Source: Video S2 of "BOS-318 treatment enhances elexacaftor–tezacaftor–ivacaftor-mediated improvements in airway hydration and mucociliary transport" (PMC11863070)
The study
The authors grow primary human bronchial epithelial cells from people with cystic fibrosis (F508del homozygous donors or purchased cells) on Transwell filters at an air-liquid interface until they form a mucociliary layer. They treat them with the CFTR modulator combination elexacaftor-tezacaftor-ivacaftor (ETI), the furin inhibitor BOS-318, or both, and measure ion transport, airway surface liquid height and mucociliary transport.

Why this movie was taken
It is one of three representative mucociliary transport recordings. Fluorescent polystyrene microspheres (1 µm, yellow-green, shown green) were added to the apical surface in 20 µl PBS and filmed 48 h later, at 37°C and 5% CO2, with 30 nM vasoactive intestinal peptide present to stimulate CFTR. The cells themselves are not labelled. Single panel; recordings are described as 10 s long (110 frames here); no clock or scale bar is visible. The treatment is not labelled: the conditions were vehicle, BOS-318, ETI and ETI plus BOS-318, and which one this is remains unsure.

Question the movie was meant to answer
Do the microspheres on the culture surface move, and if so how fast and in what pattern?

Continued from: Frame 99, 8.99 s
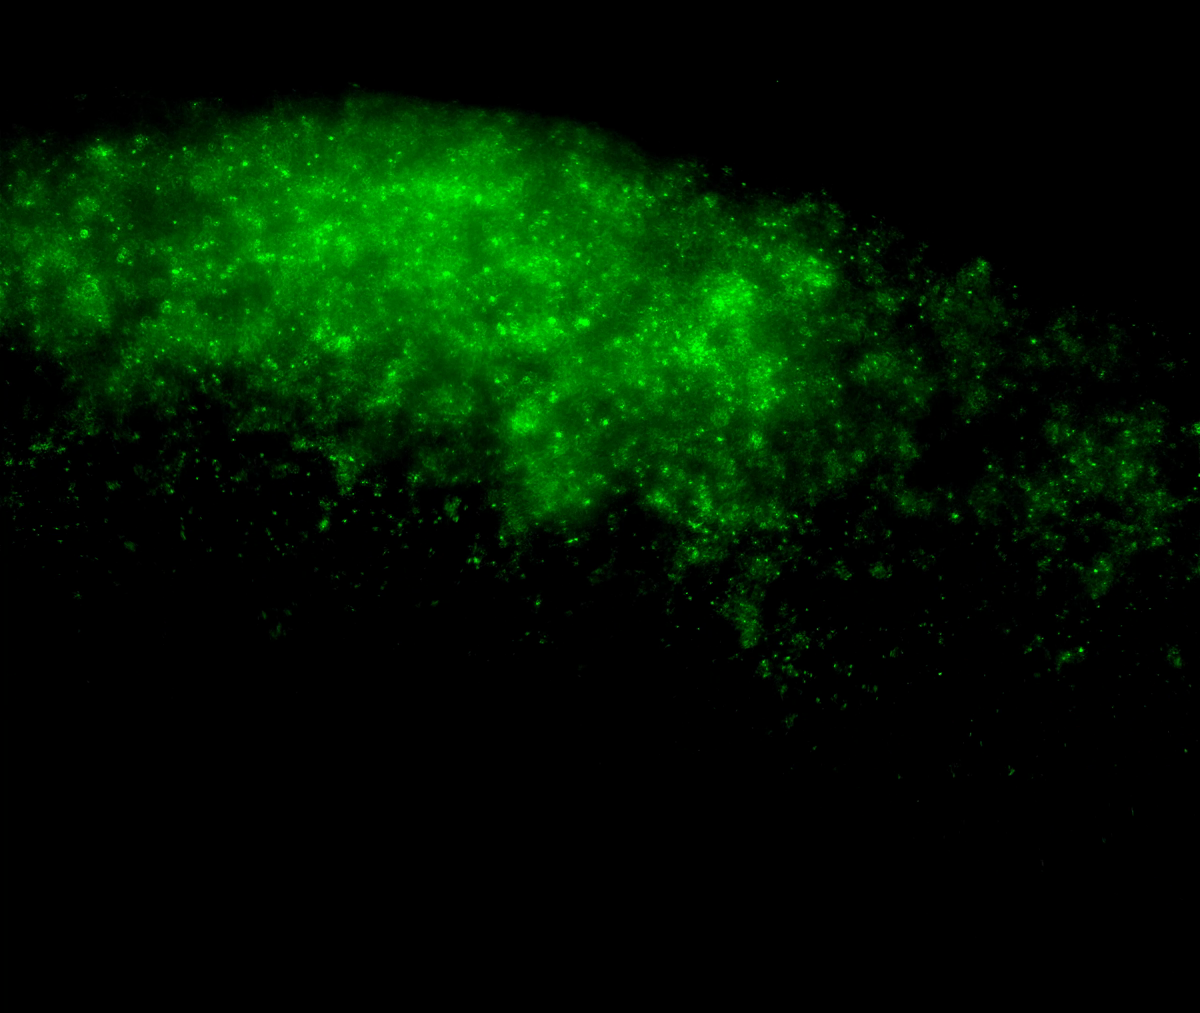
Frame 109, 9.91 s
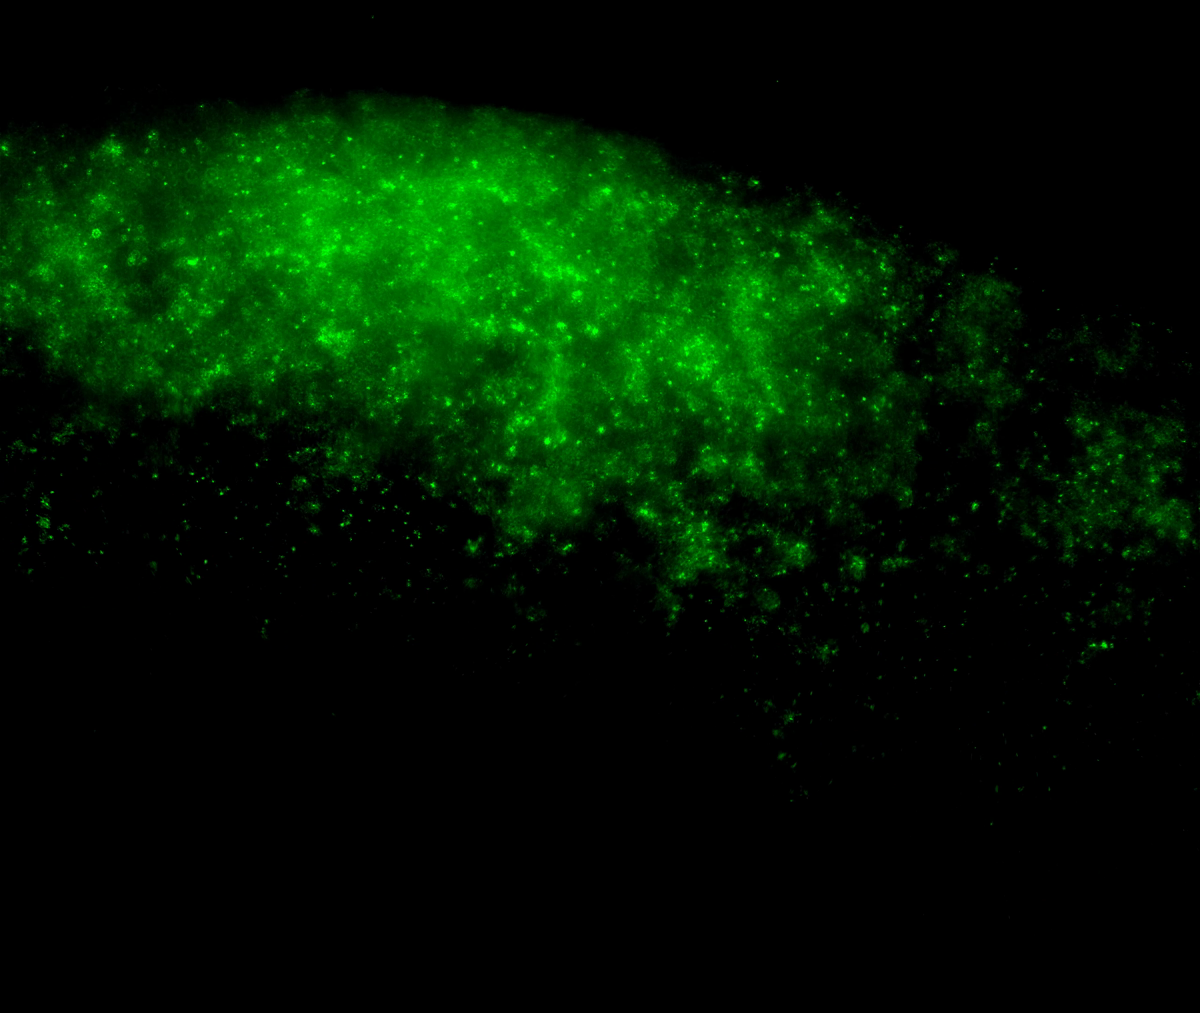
The rising stream left of the tongue, the fastest part of the layer a second or two ago, has almost stopped, while beads on the right still descend and the mass still moves right. The clockwise turn has therefore lost its left limb, and the opposite turn beside it has nearly faded. Cilia would not be expected to stop or turn so selectively within a second, so the gel probably rearranged or the moving mucus left the focal plane.

The bundle on the tongue's left edge spreads up and right into a narrow strand inside the mass, while the tongue's tip barely moves and a dark gap opens nearby. That favours a fold being pulled out by faster flow above slow or partly held mucus. The bright knot also draws out into a faint, nearly vertical streak.

Right of the tongue, the compact clump separates from the mass by about 9.2 s, drifts only slightly, then loosens into a faint scatter. A new bead-rich cluster gathers just above it, with a thin strand below. Brief links that repeatedly form and yield probably explain this, though mucus moving through focus would look similar.

Beads at the band's left end and a bright outlying pair far right both move right at similar speed, the pair slightly upward. Transport is sustained, but motion alone cannot identify the treatment.

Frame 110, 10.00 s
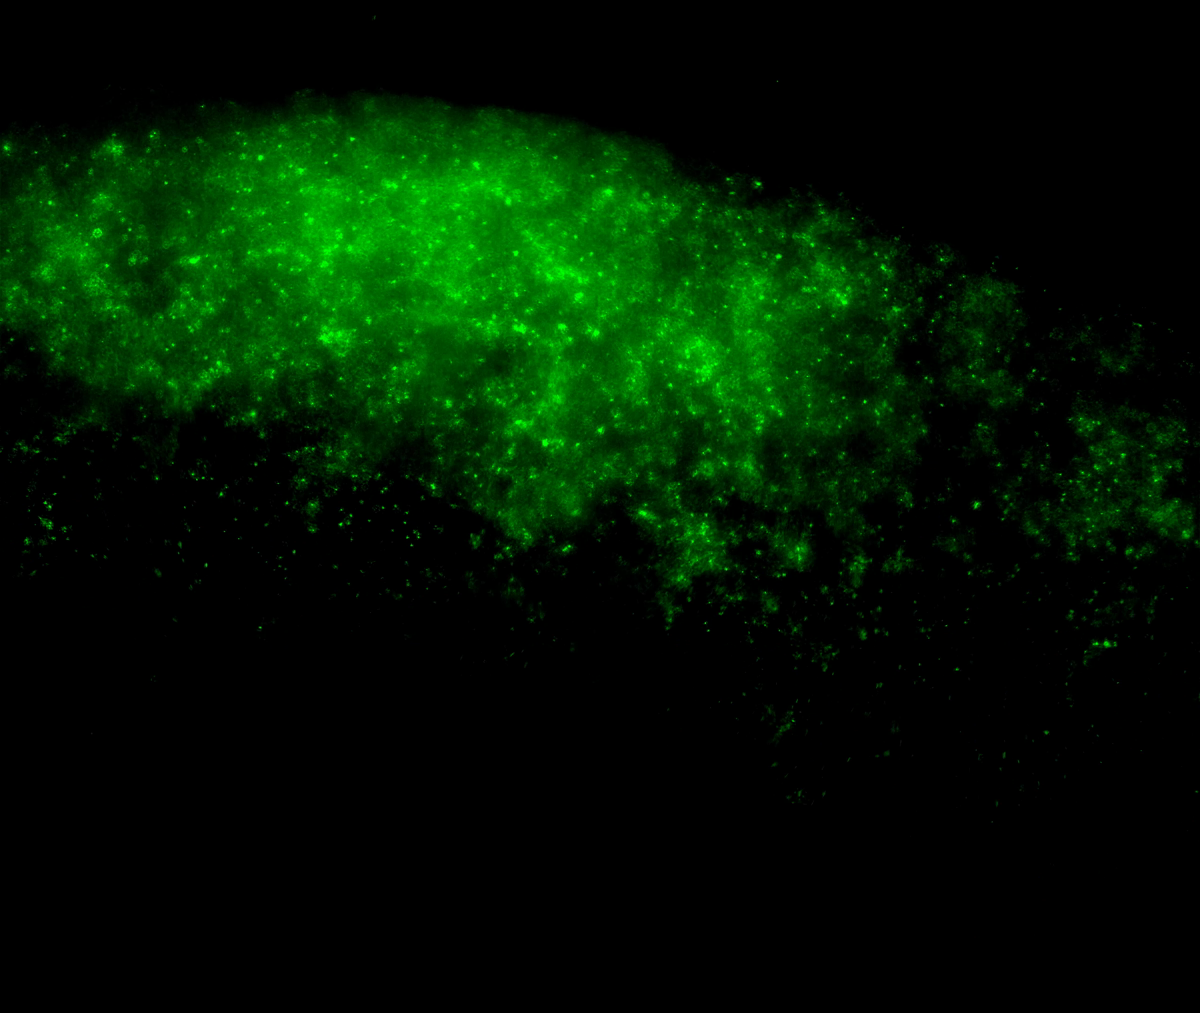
Cilia-driven flow has not visibly changed in this last 0.09 s, a single frame step. Beads along the upper, leading side of the dense mass edge right and slightly down, and the loose cluster just right of the tongue moves down by a similar small step. Beads at the band's left end and the outlying pair far right again advance at roughly the same rate. The rising stream left of the tongue remains weak. The tongue and the new cluster beside it keep their overall shape, so gel remodelling takes longer than one frame; small changes in bead brightness here are more likely shifts in focus than bonds forming or breaking.

The recording ends with mucus being carried and sheared in regional streams. Earlier they formed a clockwise turn around the tongue's base; no bead had time to complete it, and its left limb has since faded. Ciliated patches beating in different directions probably supply the drive, but the changes within seconds show that local bead motion also depends on how the gel deforms. The recording gives no absolute speed and does not say which treatment this culture received.

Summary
In airway epithelium generally, CFTR and ENaC set surface hydration, and ciliated cells propel the mucus that secretory cells supply. Here only beads are visible, so cilia are the inferred motor. At 0.00 s the beads lie in a dense, mucus-like band beside nearly bare areas. By 0.64 s regional motion is clear, and it continues to 10.00 s without a general stall. The central mass moves mainly rightward while beads below its right part descend, so the layer shears, with speeds differing at least twofold within the mass (3.03, 5.50 s). Left of the mass the flow reverses: beads descend at first, then rise (3.94 s onward). This rising stream feeds a tongue of mucus into the mass. By 6.24 s the streams form a clockwise circulation around the tongue's base, clearest at 7.71-8.35 s, with an opposite turn to its left. The rising limb then weakens (8.99 s) and almost stops (9.91 s). Loose clusters gather and disperse (4.68-9.91 s).

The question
Largely answered for motion and pattern, not for absolute speed. The microspheres clearly move: whole groups travel in different directions, which stage drift or Brownian motion would not produce. The pattern is regional and sheared: rightward through the mass, down on the right, first down and then up on the left. From 6.24 to 8.99 s the streams around the tongue's base fit a clockwise swirl; no bead is confirmed to complete it, but at the measured speeds one turn would take roughly 20-30 s. Typical beads move a little over two image pixels per frame, with some streams several times faster, but there is no scale bar. If the paper's other two recordings share its magnification and frame rate, this culture is intermediate: beads in Video S1 are essentially motionless, and the main stream in Video S3 runs roughly ten times faster. All three are unlabelled, so the movie alone cannot link this motion to ETI or BOS-318.

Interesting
1. The stream left of the mass reverses within about three seconds, and the rising stream shifts leftward, against the motion of the mass. Cilia in other bronchial cultures turned by at most about 40° in a day (PMC7242329), so gel deformation, a drifting flow pattern or mucus at another depth is more likely. The reversal is fairly certain, its cause is not. Image cilia and beads together, in depth.

2. The tongue stays near one place from 3.94 to 10.00 s, while beads near its base almost stop. It lies by the slow centre of the clockwise turn, which may suffice to hold it; a poorly ciliated patch or mucus partly held to secretory cells could also slow it. Moderate confidence in the slow centre, low in the cause. Film for a minute or more, then stain cilia, MUC5AC and MUC5B at that site.

3. The band's outer edge keeps nearly the same smooth arc from 0.00 to 10.00 s although beads move along it. Ciliary streamlines, or a physical rim such as the filter edge, may confine the mucus. The stable edge is fairly certain, its cause is not. Image the whole filter at low magnification, then map cilia orientation.

4. Clusters gather and loosen within about a second, perhaps because weak mucus links form and yield. Low confidence, since strands changing focus look similar. Fast volumetric imaging with labelled mucins would separate the two; microrheology under each treatment could test whether hydration changes it.

